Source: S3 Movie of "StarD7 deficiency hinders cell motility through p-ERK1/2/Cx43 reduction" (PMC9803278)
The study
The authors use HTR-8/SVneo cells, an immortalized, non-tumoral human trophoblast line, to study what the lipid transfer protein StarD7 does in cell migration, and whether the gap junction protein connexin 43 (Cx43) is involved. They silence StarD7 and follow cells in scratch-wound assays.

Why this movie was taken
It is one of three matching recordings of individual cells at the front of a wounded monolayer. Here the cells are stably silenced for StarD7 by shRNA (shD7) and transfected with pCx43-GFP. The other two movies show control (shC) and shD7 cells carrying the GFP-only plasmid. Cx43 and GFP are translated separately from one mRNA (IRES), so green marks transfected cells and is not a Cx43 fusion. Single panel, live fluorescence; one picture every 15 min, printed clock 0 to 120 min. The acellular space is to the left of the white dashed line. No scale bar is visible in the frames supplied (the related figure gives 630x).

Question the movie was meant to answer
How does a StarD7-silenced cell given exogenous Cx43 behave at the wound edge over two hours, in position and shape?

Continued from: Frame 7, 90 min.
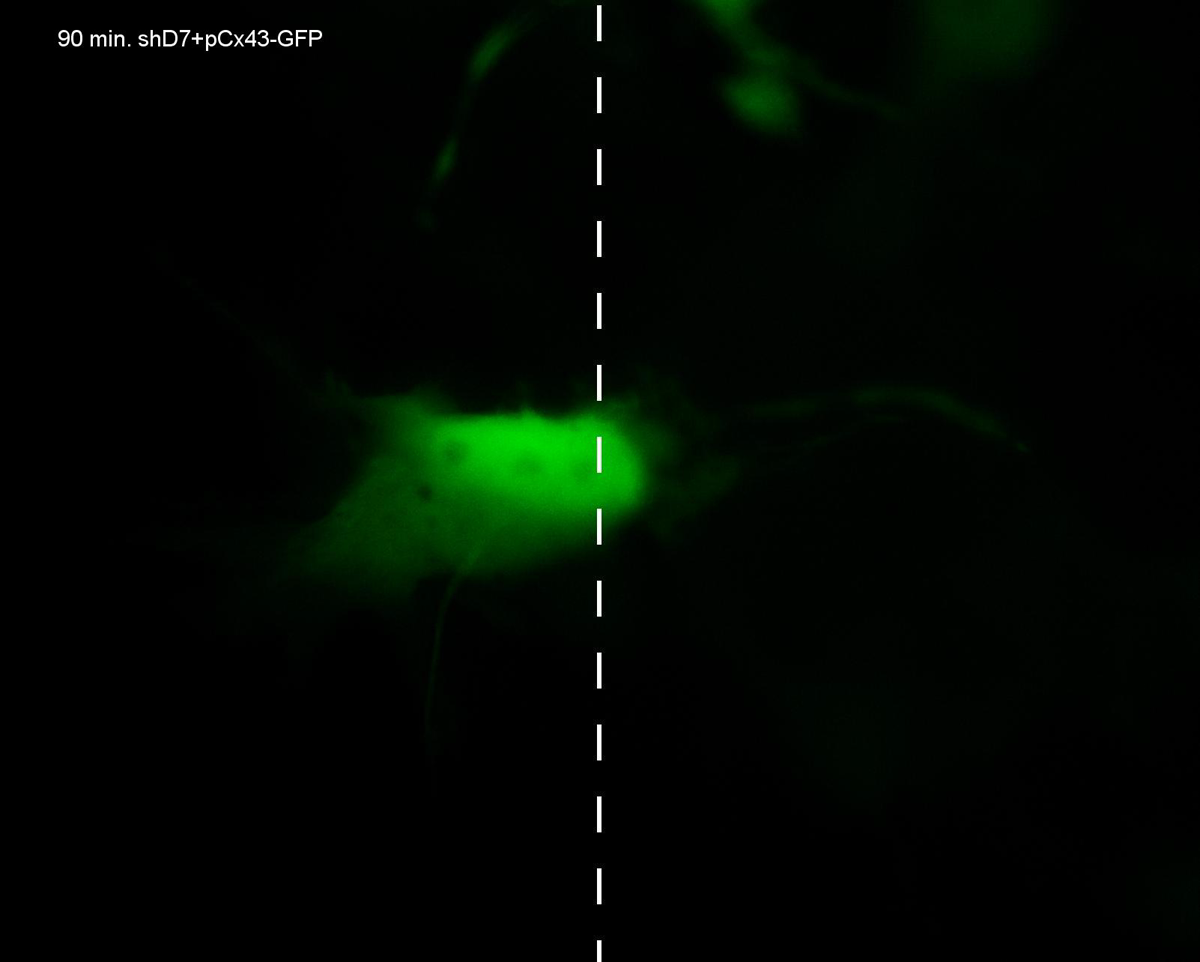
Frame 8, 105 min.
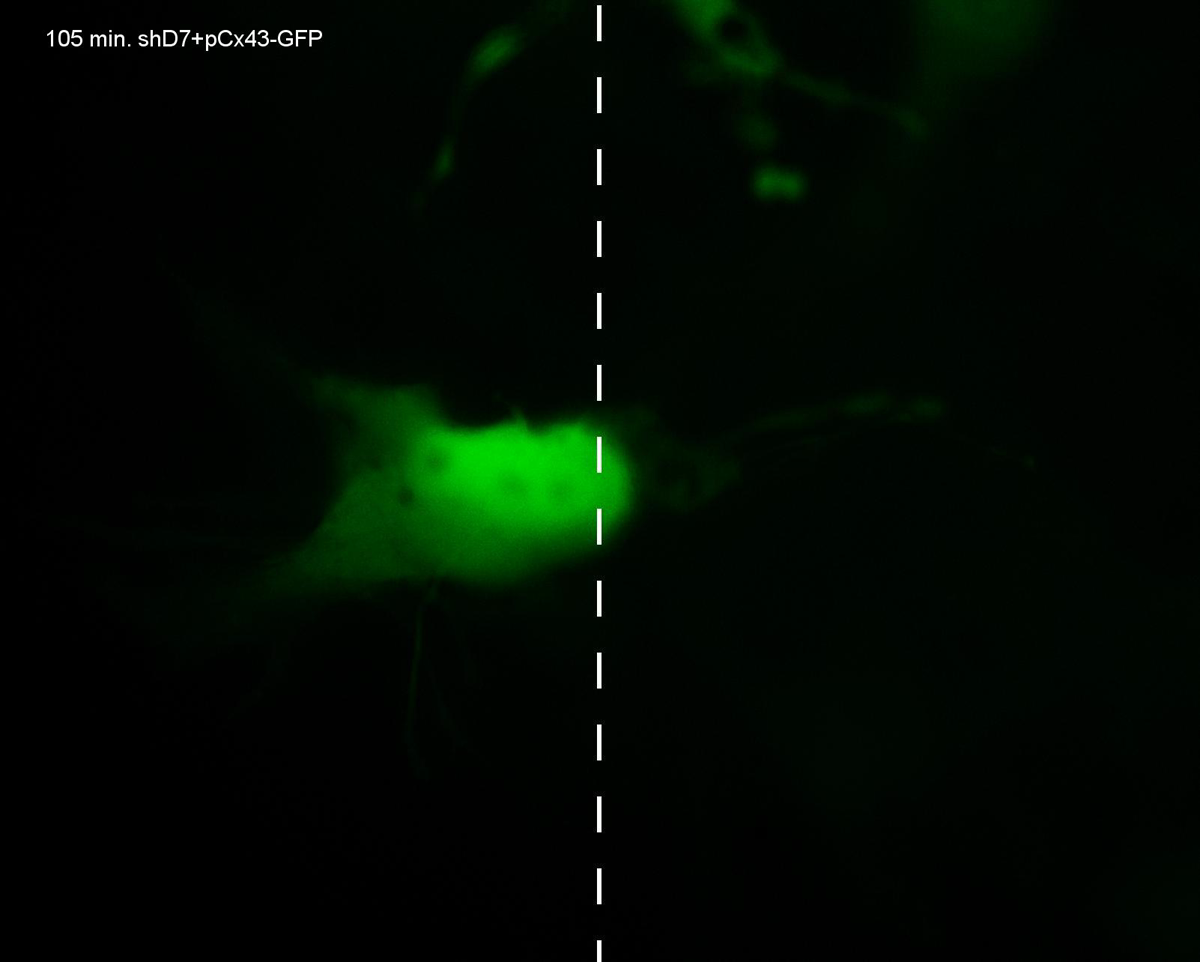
The trophoblast is still hauling its nucleus into the wound, more slowly than in the previous interval, while filling two front arms with cytoplasm. The presumed nucleoli and the sharper vesicle or vacuole all move modestly forward, while the distal tail tip and a nearby cell's process do not, so drift is an unlikely cause. The nucleoli shift by unequal amounts and directions, suggesting that the nucleus is turning or deforming as it is pulled. About nine tenths of the cell now lies past the margin.

The upper front corner has thickened and the lower one has lengthened, with a concave edge between them, probably actin-driven spreading at two adhesive sites with cortical tension between. Behind, cytoplasm has drained from the outer tail and gathered into beads nearer the body, leaving a faint thread to the old tip. This favours a retraction fibre still anchored there, with detachment incomplete. Several thin side fibres are visible where one dominated. The transfected neighbour also changes shape, breaking into rounded segments, but it was given the same Cx43 plasmid and so cannot show what Cx43 does.

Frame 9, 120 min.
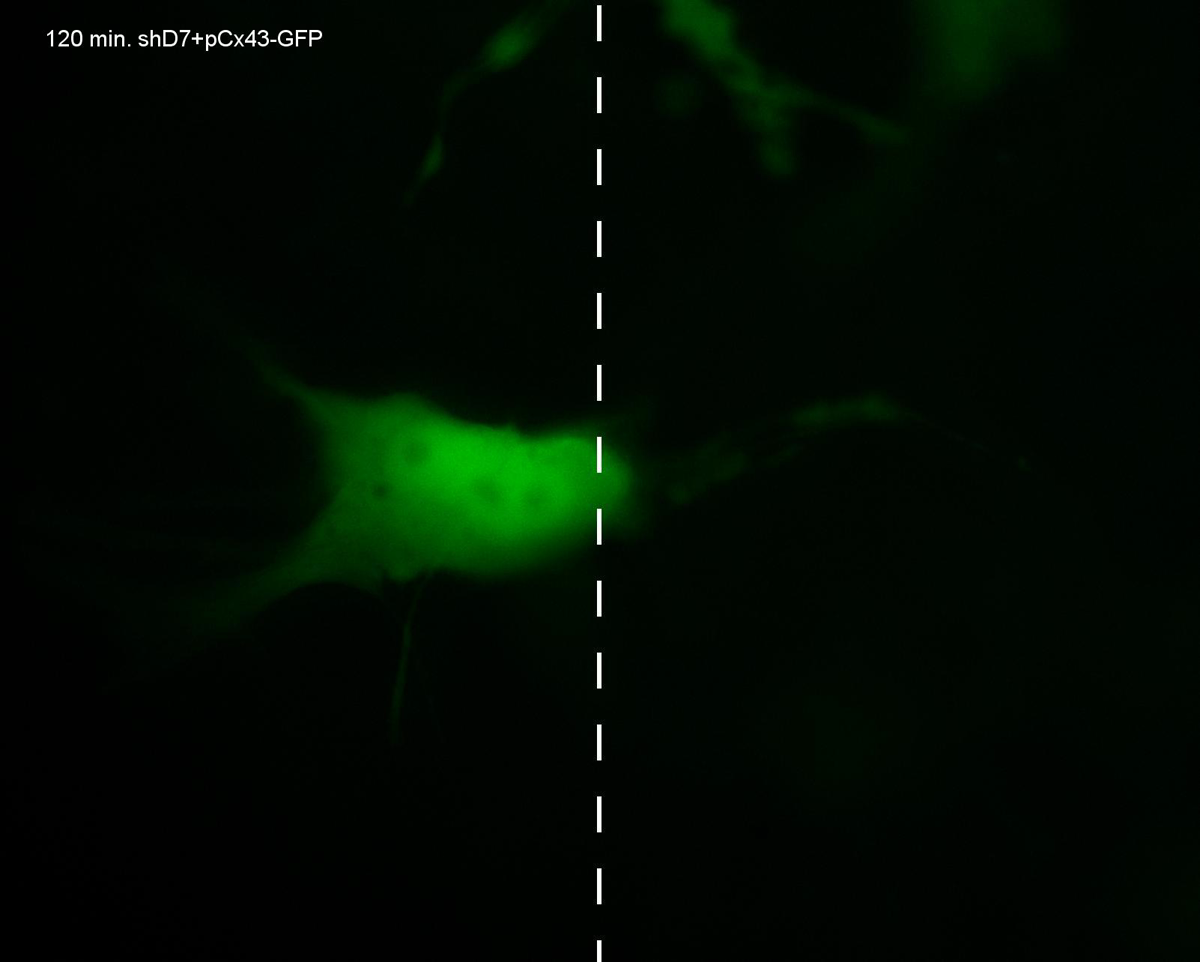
The trophoblast is still moving its presumed nucleus into the wound, now pulled along between two tapering front arms. The three presumed nucleoli and the sharper vesicle advance by similar amounts, with a slight tilt of the whole group, so nucleus and surrounding cytoplasm probably move and turn together. The tail tip and nearby processes shift much less, so drift explains only part of this. The rounded rear boundary barely moves, so this step looks more like forward transport of contents than rear retraction.

Cytoplasm has filled both arms, and the upper one follows a faint strand already present at 105 min. The deeper notch between them suggests cortical tension between two adhesive anchors. Behind, the residue has drawn into thin strands still reaching the old tip, so detachment remains incomplete.

Over two hours, this StarD7-silenced, Cx43-transfected cell has carried most of its body across the margin and become elongated along the wound axis. Attributing that to Cx43 requires the GFP-only control cells.

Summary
A trophoblast entering a wound extends and anchors a front, moves its contents forward and detaches its rear. These steps are normally driven by actin polymerisation, adhesion turnover and actomyosin contraction, none of them labelled here. Free GFP shows only transfection and cell shape or thickness. At 0 min the StarD7-silenced cell was stellate, with its body behind the margin and one process across it. By 30 min the process had broadened into a wedge, and a thin lamella spread ahead from 45 min. Body transport was fastest between 45 and 90 min: the thick core crossed the margin by 60 min, three presumed nucleoli then advanced together, and the rear emptied. After 90 min the body advanced at about half that pace. By 120 min over nine tenths of the cell lay in the open space, led by two tapering arms and trailed by strands still reaching the old rear anchor. Front extension thus preceded body transport, and rear detachment was never completed.

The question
The StarD7-silenced, pCx43-GFP cell moved its body forward by roughly one body width, from behind the margin (0 and 30 min), to straddling it (60 min), to mostly beyond it (90 and 120 min). Its shape changed from stellate to elongated along the wound axis, with two front arms and a thin trailing tail. The far tail tip stayed almost fixed, so drift does not explain the advance.

In the matching GFP-only movies, the control cell advanced about half as far and ended with roughly two thirds of its area past the line. The StarD7-silenced cell, still joined to neighbours, never brought its body across. That order fits restored migration with Cx43, and StarD7 knockdown also slows another trophoblast line, JEG-3 [PMC3430668]. It is one recording per condition, however, and debris in the silenced GFP-only movie shifts away from the wound, so drift there is not excluded. Neither Cx43 nor StarD7 is measured in these cells. The movie cannot separate gap-junction coupling from channel-independent effects of the Cx43 tail, known to promote migration in other cells [PMC8745637].

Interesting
1. The rear anchor outlasted body translocation. The tail tip stayed nearly fixed while GFP-filled cytoplasm first reached out toward it, up to 90 min, then drained back into uneven segments by 120 min. Rear adhesion turnover may limit speed. The persistence is clear, the cause a guess. Image paxillin and membrane label in all three conditions, with longer recording to see whether fragments are left behind.

2. A faint front strand, present from 0 min, lies close to where the upper arm fills by 120 min. It may act as a pioneer process guiding later spreading. Confidence is moderate, since the strand itself shifts forward. Track it with membrane and actin reporters at shorter intervals, and sever it by laser.

3. A transfected process beyond the margin, apparently from a neighbour, carries bright beads from 15 min and itself extends into the wound. The beads could be cytoplasm moving along it, or pearling of a tense or stressed process. The beading is clear, its meaning uncertain. Fast imaging with membrane and microtubule labels, plus viability and phototoxicity controls, would help.

